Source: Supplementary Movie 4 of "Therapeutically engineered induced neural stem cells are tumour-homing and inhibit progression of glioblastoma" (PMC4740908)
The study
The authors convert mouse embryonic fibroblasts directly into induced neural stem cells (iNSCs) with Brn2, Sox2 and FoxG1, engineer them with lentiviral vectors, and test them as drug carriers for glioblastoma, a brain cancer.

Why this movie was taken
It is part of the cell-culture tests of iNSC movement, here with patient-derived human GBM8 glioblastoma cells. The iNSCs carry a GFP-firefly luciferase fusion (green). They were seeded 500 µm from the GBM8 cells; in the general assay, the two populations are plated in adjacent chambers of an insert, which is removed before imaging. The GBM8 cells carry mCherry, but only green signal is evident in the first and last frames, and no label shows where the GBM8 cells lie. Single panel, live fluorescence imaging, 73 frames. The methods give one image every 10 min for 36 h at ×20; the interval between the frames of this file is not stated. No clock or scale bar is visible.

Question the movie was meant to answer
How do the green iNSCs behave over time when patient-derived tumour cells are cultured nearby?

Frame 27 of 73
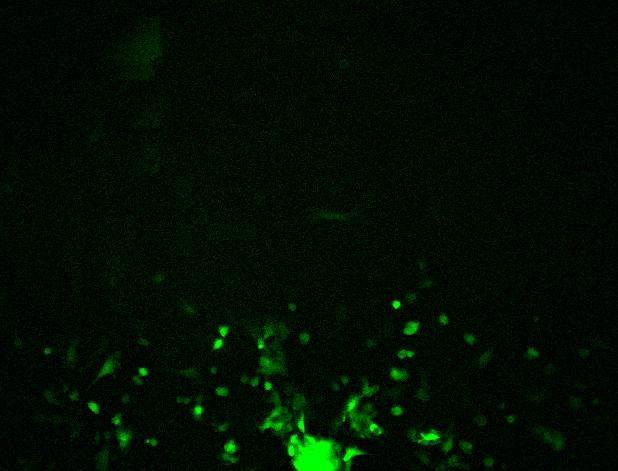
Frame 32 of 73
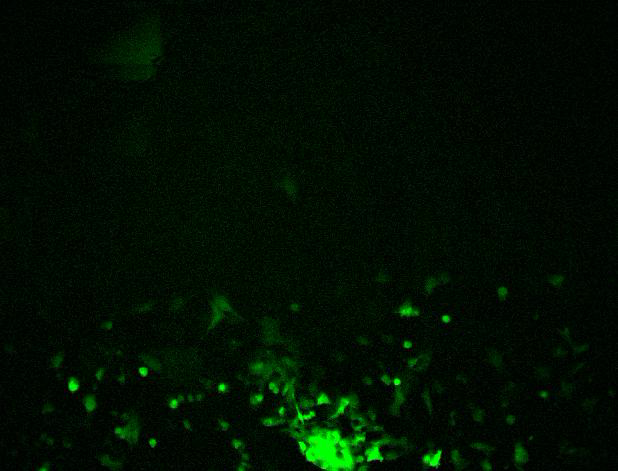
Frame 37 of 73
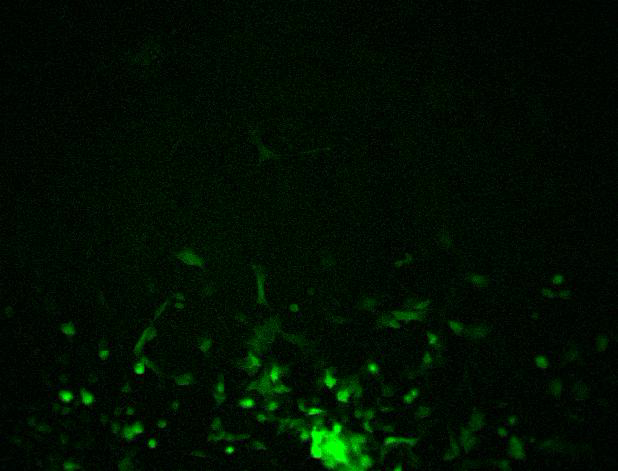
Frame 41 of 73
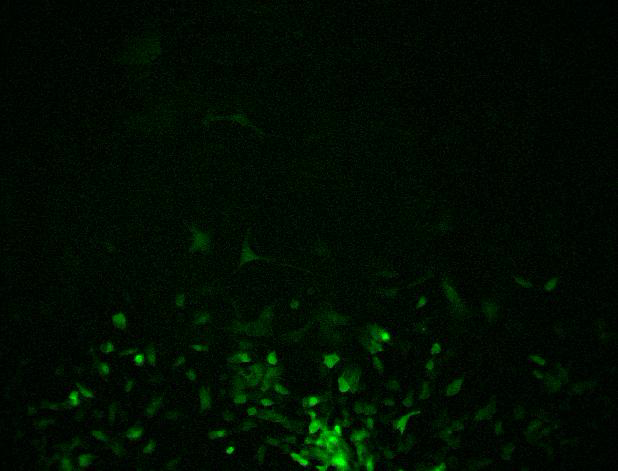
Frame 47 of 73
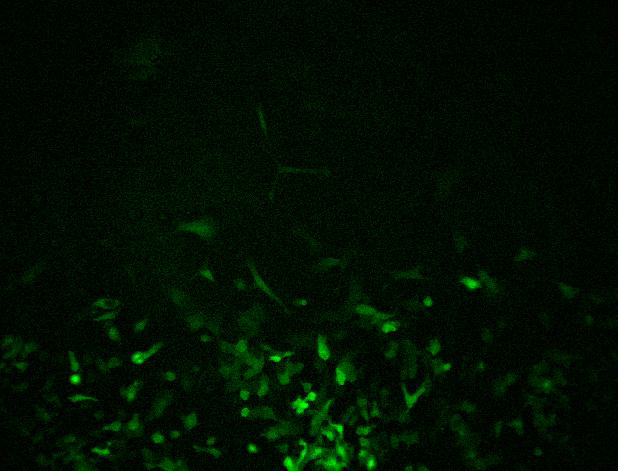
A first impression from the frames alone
Round iNSCs stay parked for tens of frames while neighbours stream past. Seen: one small round body stays almost in place from about frame 27 to 64, with only a small shift around frames 44-46, while motile cells pass and the dense zone reaches it. A second sphere stays nearly fixed from about frame 55 to 71. More round bodies collect along the front after frame 51. By contrast, the leader that became a sphere at frame 51 had already been replaced by flatter cells at frame 52. Inference: these are not ordinary mitotic cells. Floating debris should drift, and cells with ruptured membranes usually lose soluble GFP, so they may be anchored, membrane-intact cells in quiescence, mitotic arrest or failed spreading. A non-migrating, GFP-retaining subpopulation would matter for a drug carrier and is not described in the background. Identity between the sampled frames is probable rather than certain.

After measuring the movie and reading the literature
Round green cells pause; some lose their signal
Small round green stem cells do sit still for 10-26 frames beside the moving front, but only for a time: of 14 such stays, six ended with the body shifting while still round, four with the green signal lost, one with the cell elongating and three unclearly, which fits ordinary rounding, poor attachment and some cell death better than a special parked cell type.

What cannot be tested comes first. Movie 4 has only green fluorescence: no death dye, nuclear marker or transmitted light. The cause of the round, still bodies is therefore inferred.

The bodies themselves are real. Tracking all frames found 14 stays of 10-26 frames, probably about 12 cells, and none in 40 runs with displaced detections. They did not share the population's upward movement.

The main example is less simple than described. It sits dimly at one place from frame 24 to 45, broadens, shifts 8-10 pixels, then sits smaller and brighter until frame 66 and is gone at 67. One cell is probable; replacement at the shift is possible. The second example followed a dim irregular cell at frame 54 and moved again near frame 70.

I counted how the 14 stays ended. Six bodies shifted while still round, four lost their signal, one elongated and three were unclear. So being parked is usually temporary, but a return to a migrating shape was seen only once. Two measurements weaken the first reader's picture. Round objects were only somewhat more stationary than elongated ones over 10 frames (39% versus 24% moved less than 6 pixels), and fewer than one in five could be followed. The gathering at the front was modest and brief, while the whole-field share of round bodies fell.

Ordinary mitosis is unlikely, as the first reader said: all 14 are smaller than the one-frame sphere at frame 51, although that is a single reference.

Movie 1 adds transmitted light. One round green cell stays in the gap for 103 frames, partly spreads, rounds, brightens, blebs, and loses its green within two frames, while a small body remains there for at least 70 more. This looks like death and membrane rupture, though undyed. It shows that long GFP retention does not prove lasting health. A second cell stayed round for about 25 frames and changed shape as the front arrived. Thus one of two died, apparently.

The best account is a mixture of loosely attached or stressed cells, some dying, at about 60%. A stable non-migrating class is not excluded but has little support.

The paper reports only migration to GBM8 within 36 h, with averages for U87; Fig. 3 and the supplement do not mention round or static cells. The nearest paper opened shows stressed neuronal cells shrinking and blebbing reversibly; stationary neural progenitors are known in slices. The observation is unreported here but ordinary. It is a caution against counting every green body as a working carrier.

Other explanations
1) Live, loosely attached cells pausing or settling, without death, as the main class: about 20%. For: 6 of 14 shift still round; the second Movie 1 cell. Against: 4 of 14 lose signal.
2) Stable quiescent or non-migrating iNSC subpopulation: about 10%. For: GFP kept for long; 6 of 14 remain round. Against: B came from an irregular motile cell; A shifted midway; 4 of 14 lose signal. Cannot be tested without markers.
3) Prolonged mitotic arrest: about 5%. Against: 14 of 14 bodies have median diameters of 5.9-7.9 px versus 11.3 px for the brief f51 sphere (n=1 reference, itself not proved mitotic); no clear two-daughter exit.
4) Different cells occupying one spot: chance linking gave 0 in 40 runs, but that jitter destroys all real positions, so it is a mild test. Frame-by-frame crops support continuity. For A at f44-47, about 25% that a second cell took over.
5) Imaging artefact: about 2%; bodies arise, deform and vanish, and no frames are repeated.
The remainder is unresolved mixture.

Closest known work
Nearest: PMC10329692 (opened, passages): stressed neuronal cell lines shrink and bleb and can recover before cytochrome c release. Same: a rounded state with recovery or death. Differs: imposed toxin, neuronal lines, molecular markers. What is left as new is only that such stays occur, unprovoked, among iNSCs in this migration assay.
PMC4740908 (opened): the same movie, population migration only.
PMC2780296 (opened, passages): stationary SVZ stem and progenitor cells beside motile neuroblasts; differs in being tissue, 1-2 h recordings and marker-defined.
PMC4633175 (opened, passages): SOX2-reprogrammed human iNSC-like cells became senescent, and non-proliferating cells probably detached; no migration assay.
PMC11538215 (not opened, search summary only): migration used to tell senescent mesenchymal stem cells; a lead.
Searches 23, 25, 33, 34 gave nothing closer by title or abstract.

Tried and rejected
Chance linking: 0 of 40 jittered runs, a mild test. Global drift: modal displacement of detections is about 0.5-1 px per frame up the image in late frames, which A and B do not share. Flicker as the cause of A's loss: rejected, A stays absent in high-gain frames 68, 70, 73. Round versus elongated comparison: only a modest difference and low follow-through, so it does not establish two motility classes. A steady build-up of round bodies: not supported. Automatic Movie 1 tracks were mostly elongated or near-tumour objects, so only two visually checked bodies are used. Matching Fig. 3f to a frame was not possible (files not in sandbox); 30 min per frame is an inference from 36 h over 72 intervals. Daughters of the f51 sphere were not resolved.

